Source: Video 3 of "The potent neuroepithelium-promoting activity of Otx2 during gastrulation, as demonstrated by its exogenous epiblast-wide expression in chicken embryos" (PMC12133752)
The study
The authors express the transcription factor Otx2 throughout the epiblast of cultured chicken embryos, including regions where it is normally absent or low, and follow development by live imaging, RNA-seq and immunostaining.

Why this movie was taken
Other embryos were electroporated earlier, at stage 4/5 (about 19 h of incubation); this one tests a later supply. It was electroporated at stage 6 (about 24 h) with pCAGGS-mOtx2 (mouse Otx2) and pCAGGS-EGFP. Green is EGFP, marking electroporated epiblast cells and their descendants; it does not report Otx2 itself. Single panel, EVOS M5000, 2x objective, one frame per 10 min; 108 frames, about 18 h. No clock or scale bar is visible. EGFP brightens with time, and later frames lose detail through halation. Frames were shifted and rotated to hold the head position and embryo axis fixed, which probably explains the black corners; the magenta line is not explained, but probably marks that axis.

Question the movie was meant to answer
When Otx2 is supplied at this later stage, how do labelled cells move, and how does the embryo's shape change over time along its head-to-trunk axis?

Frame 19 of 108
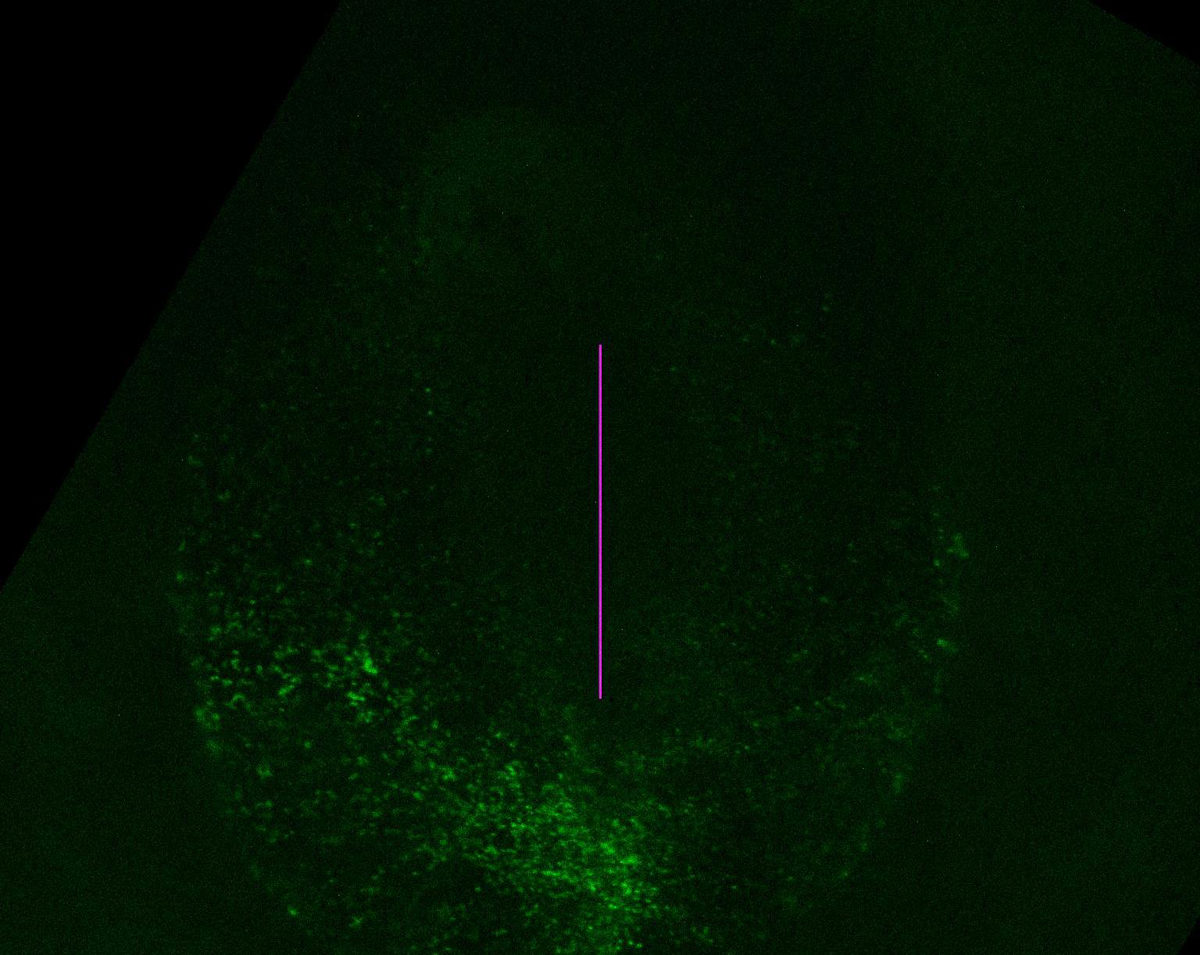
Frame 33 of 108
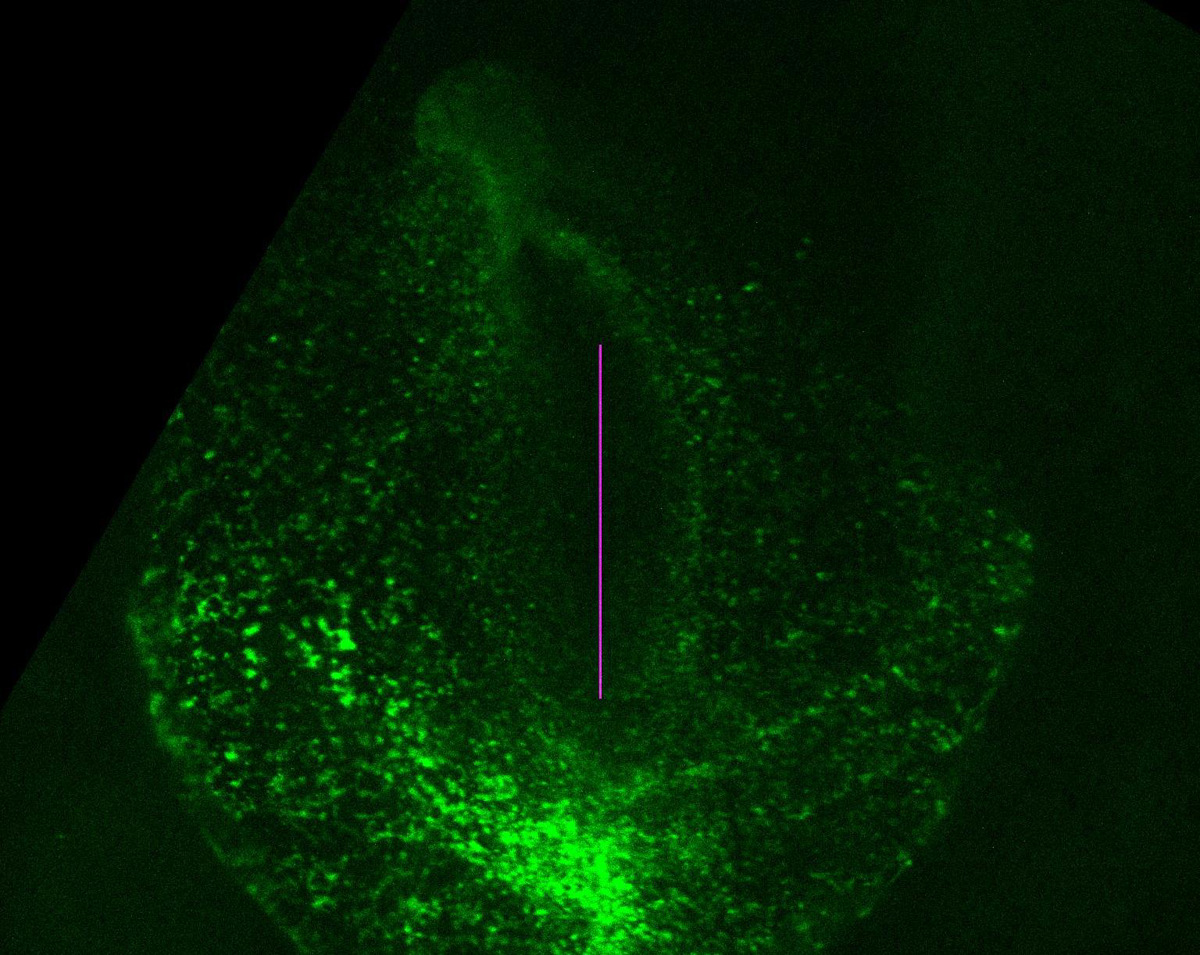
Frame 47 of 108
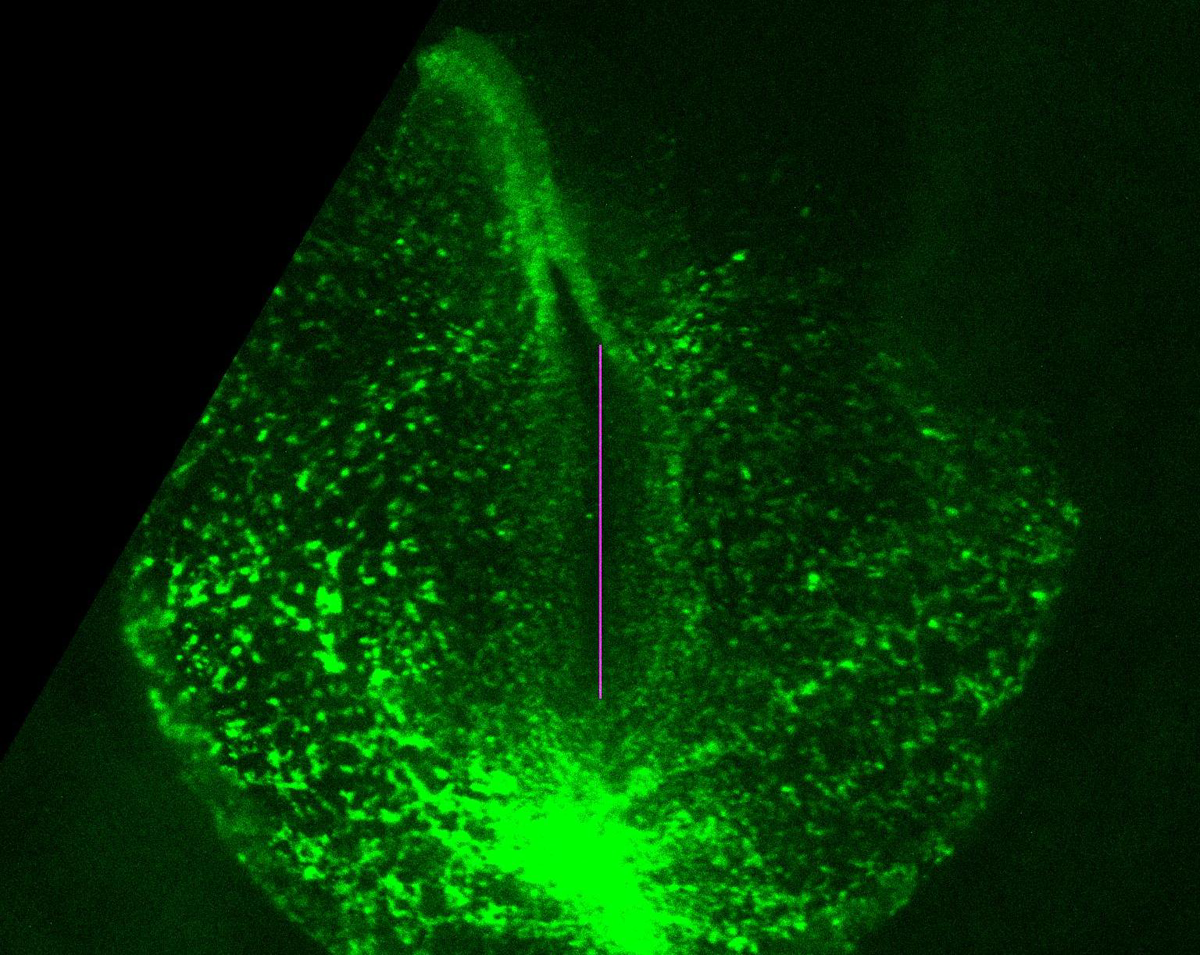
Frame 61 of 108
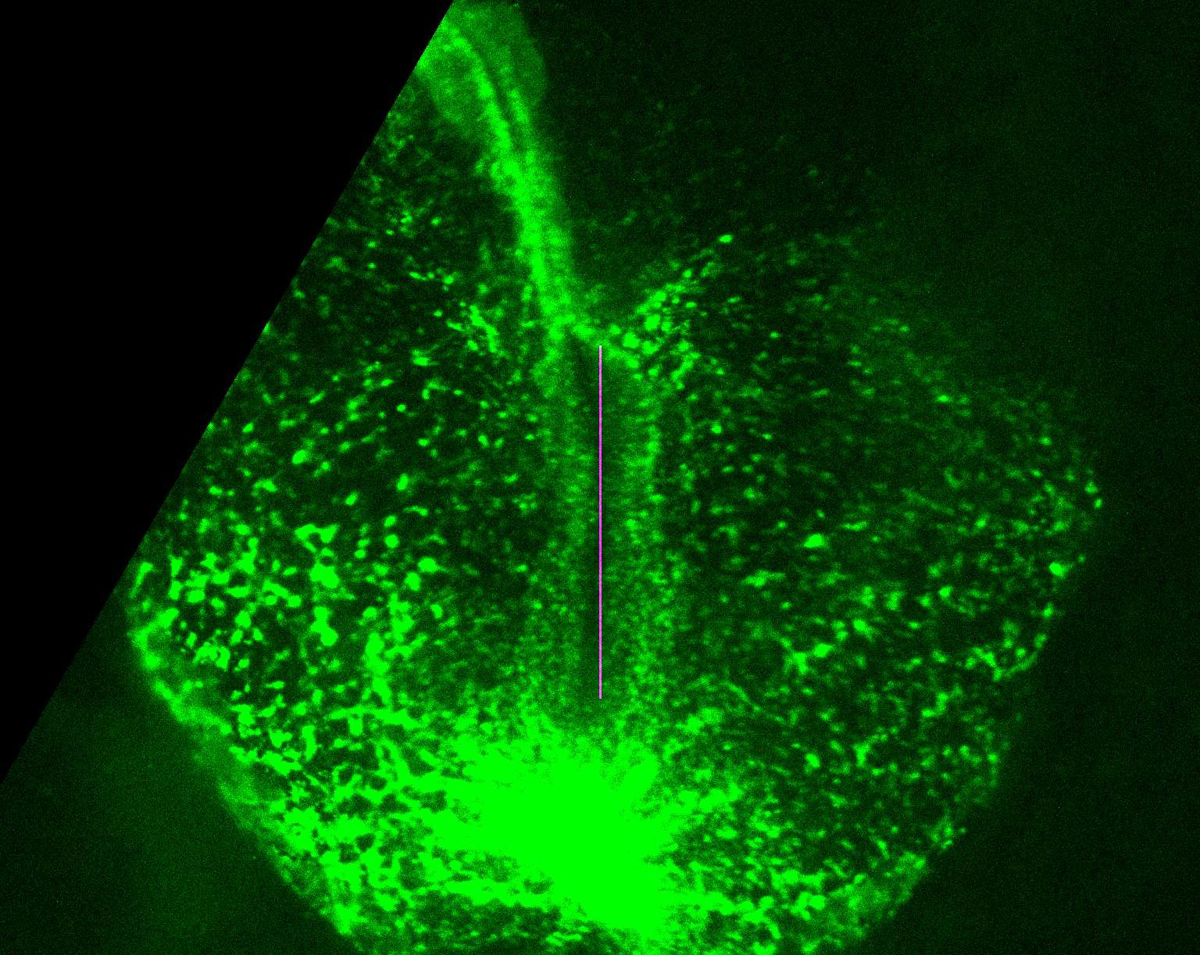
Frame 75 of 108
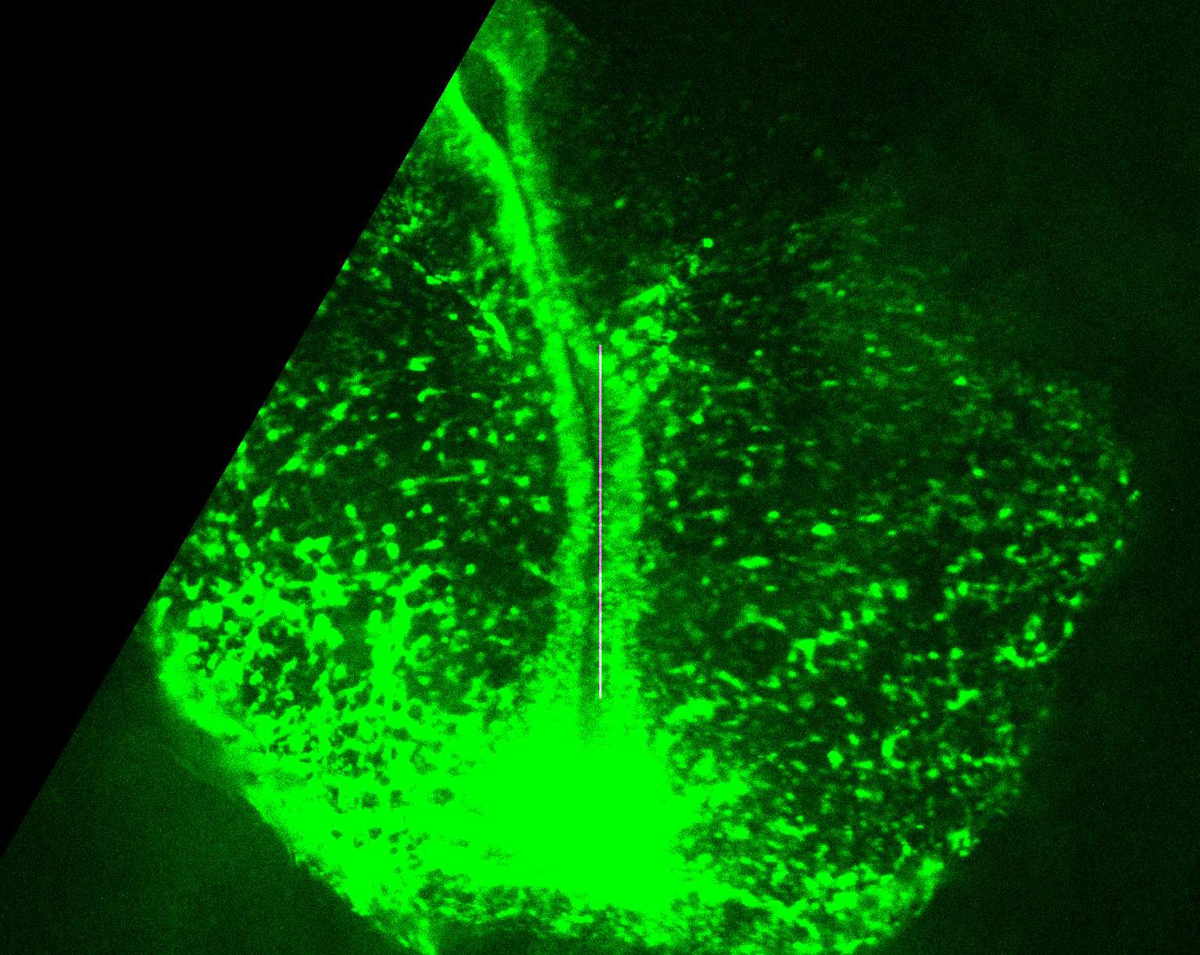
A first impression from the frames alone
The posterior patch leaves no clear labelled trail in the midline as the axis forms. Seen: a heavily labelled population spans the posterior midline, yet the strip ahead of it stays dark while the flanking bands close in; the patch stays compact and brightens. Known: node, streak and neighbouring epiblast leave descendants in floor plate, notochord and paraxial tissue as they regress. Inference: either node and midline precursors were not electroporated, or labelled, probably Otx2-expressing, posterior cells are retained and fail to feed the axis. The second would link retention to the elongation stall.

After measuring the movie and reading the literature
Dark trunk midline also appears in a control embryo
The dark stripe down the middle of this Otx2 chick embryo is at least as dark in the one control embryo filmed without added Otx2, so the stripe is not evidence that bright cells at the tail end are being held back; whether they are was not tested.

What could not be tested comes first. No section of this embryo and no tracing of single patch cells is available, and no stage-6 EGFP-only movie exists. So the strip's tissue identity and any retention of patch cells remain untested.

As the chick trunk forms, the neural plate is assembled from epiblast on each side and a median strip over the notochord. A heavily labelled tail-end population need not therefore leave a labelled midline.

The dark strip is real in part of the reader's window. In frames 40-60 the midline is on average 0.28-0.38 as bright as its flanks, and none of eight off-midline positions is as dark. By frames 64 and 68, four and five of eight are, as the bands close and halation spreads. "No trail" also overstates it: speckles beside the midline rise to 29-33 per 10^4 px by frame 61, against 28-42 in the flanks, and the flanking bands run into the patch. The patch is clipped from about frame 47, so its compactness cannot be measured.

The control decides how to read the strip. The reader said an equally dark midline in EGFP-only embryos would refute the retention reading. The strip is in 3 of 3 embryos filmed, including the one control. At matched flank brightness the ratio is 0.28 in the control, 0.24 in the stage-4/5 Otx2 embryo and 0.38 here: this embryo is not darker. The two others were electroporated earlier, but a fixed control from the stage-6 experiment, Fig 6A, shows the same dark centre line.

The ordinary reading, inferred rather than shown, is a normal midline that is unlabelled or hidden by groove and depth. The laboratory's reviews derive notochord and trunk floor plate from the node/chordoneural hinge, and DNA was applied to the epiblast surface. Another review says trunk floor plate is mostly induced, which weakens the unlabelled-descendant explanation but not the control comparison.

Some measurements go the other way. When flanks were dim the darkest row here reached 0.11, below the control's 0.19, and the slit's rear end stays put. Axial stretch is at most 0.03 per hour against 0.06-0.14 in the control. That is the stall the paper already reports, with the posterior cluster in Fig 5C, explained there by NMPs becoming neural. Retention remains possible, but the strip is not evidence for it.

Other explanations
1. Otx2-positive posterior cells are retained and do not feed the midline. For: trunk stretch is lower than in the control and the slit's rear end stays at y~695-720 in frames 40-76. Against as cause of the strip: 1 of 1 control has an equally dark strip while extending. Low stretch is the paper's stall and does not separate retention from progenitor loss or neural conversion. As cause of the strip ~0.05; as a contributor to the stall: untested.
2. Display artefact (clipping, halation, magenta line). Against: present with the line masked and flanks unclipped, and halation fills the trough rather than making it. For the late part of the reader's window (frames 64-75) clipping and halation do obscure the measurement. As sole cause ~0.05.
3. Geometry: label present but hidden by groove or depth. Not excluded; also normal, so included in the 0.85.
4. Electroporation missed the midline by chance in this embryo. Against: the strip is in 3 of 3 movies and in Figs 6A and 6B. ~0.05.

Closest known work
Nearest: PMC10968745 (opened at passages), the laboratory's review: floor plate and posterior notochord extend from the chordoneural hinge and join bilateral NMP-derived neural plate. Same anatomy as a midline distinct from labelled flanks; no Otx2. Left as new: nothing beyond the ratio measurement.
PMC12133752 (source, opened): same embryo; reports cluster and stall and explains the stall by neural conversion and loss of mesoderm/NMP precursors; strip not discussed.
PMC9581324 (opened at passages): common node origin of notochord and floor plate, citing Catala 1996 and Teillet 1998 (those not opened).
PMC13192143 (opened at passages): node fate review; differs by holding that trunk floor plate is mostly induced.
PMC8260230 (opened at passages): streak regression and NMP fates in normal chick; node makes notochord, anterior streak paraxial mesoderm, posterior epiblast converges to midline.
PMC9017232, PMC5791209: search result only, not opened.

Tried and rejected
A first trough search over a wide window picked chance gaps; replaced by a search within 15 px of the midline, then tested against 8 off-midline positions, which removed frames 64 and 68 from the confirmed range. Thresholded slit-tip positions were noisy in the control (700, 725, 750, 800, 775 in frames 30-42) and did not move clearly in Video2 (715-790), so lengthening there rests on fixed-row ratios (y~690: 0.86 at frame 21 to 0.27 at frame 36) and the kymograph. Raw velocities contain residual drift of about -40 to -60 um/h, so only their axial gradient was used. One script gave no output and was rerun. An absolute-threshold speckle count was replaced by a noise-scaled one. Patch area was dropped because of clipping.

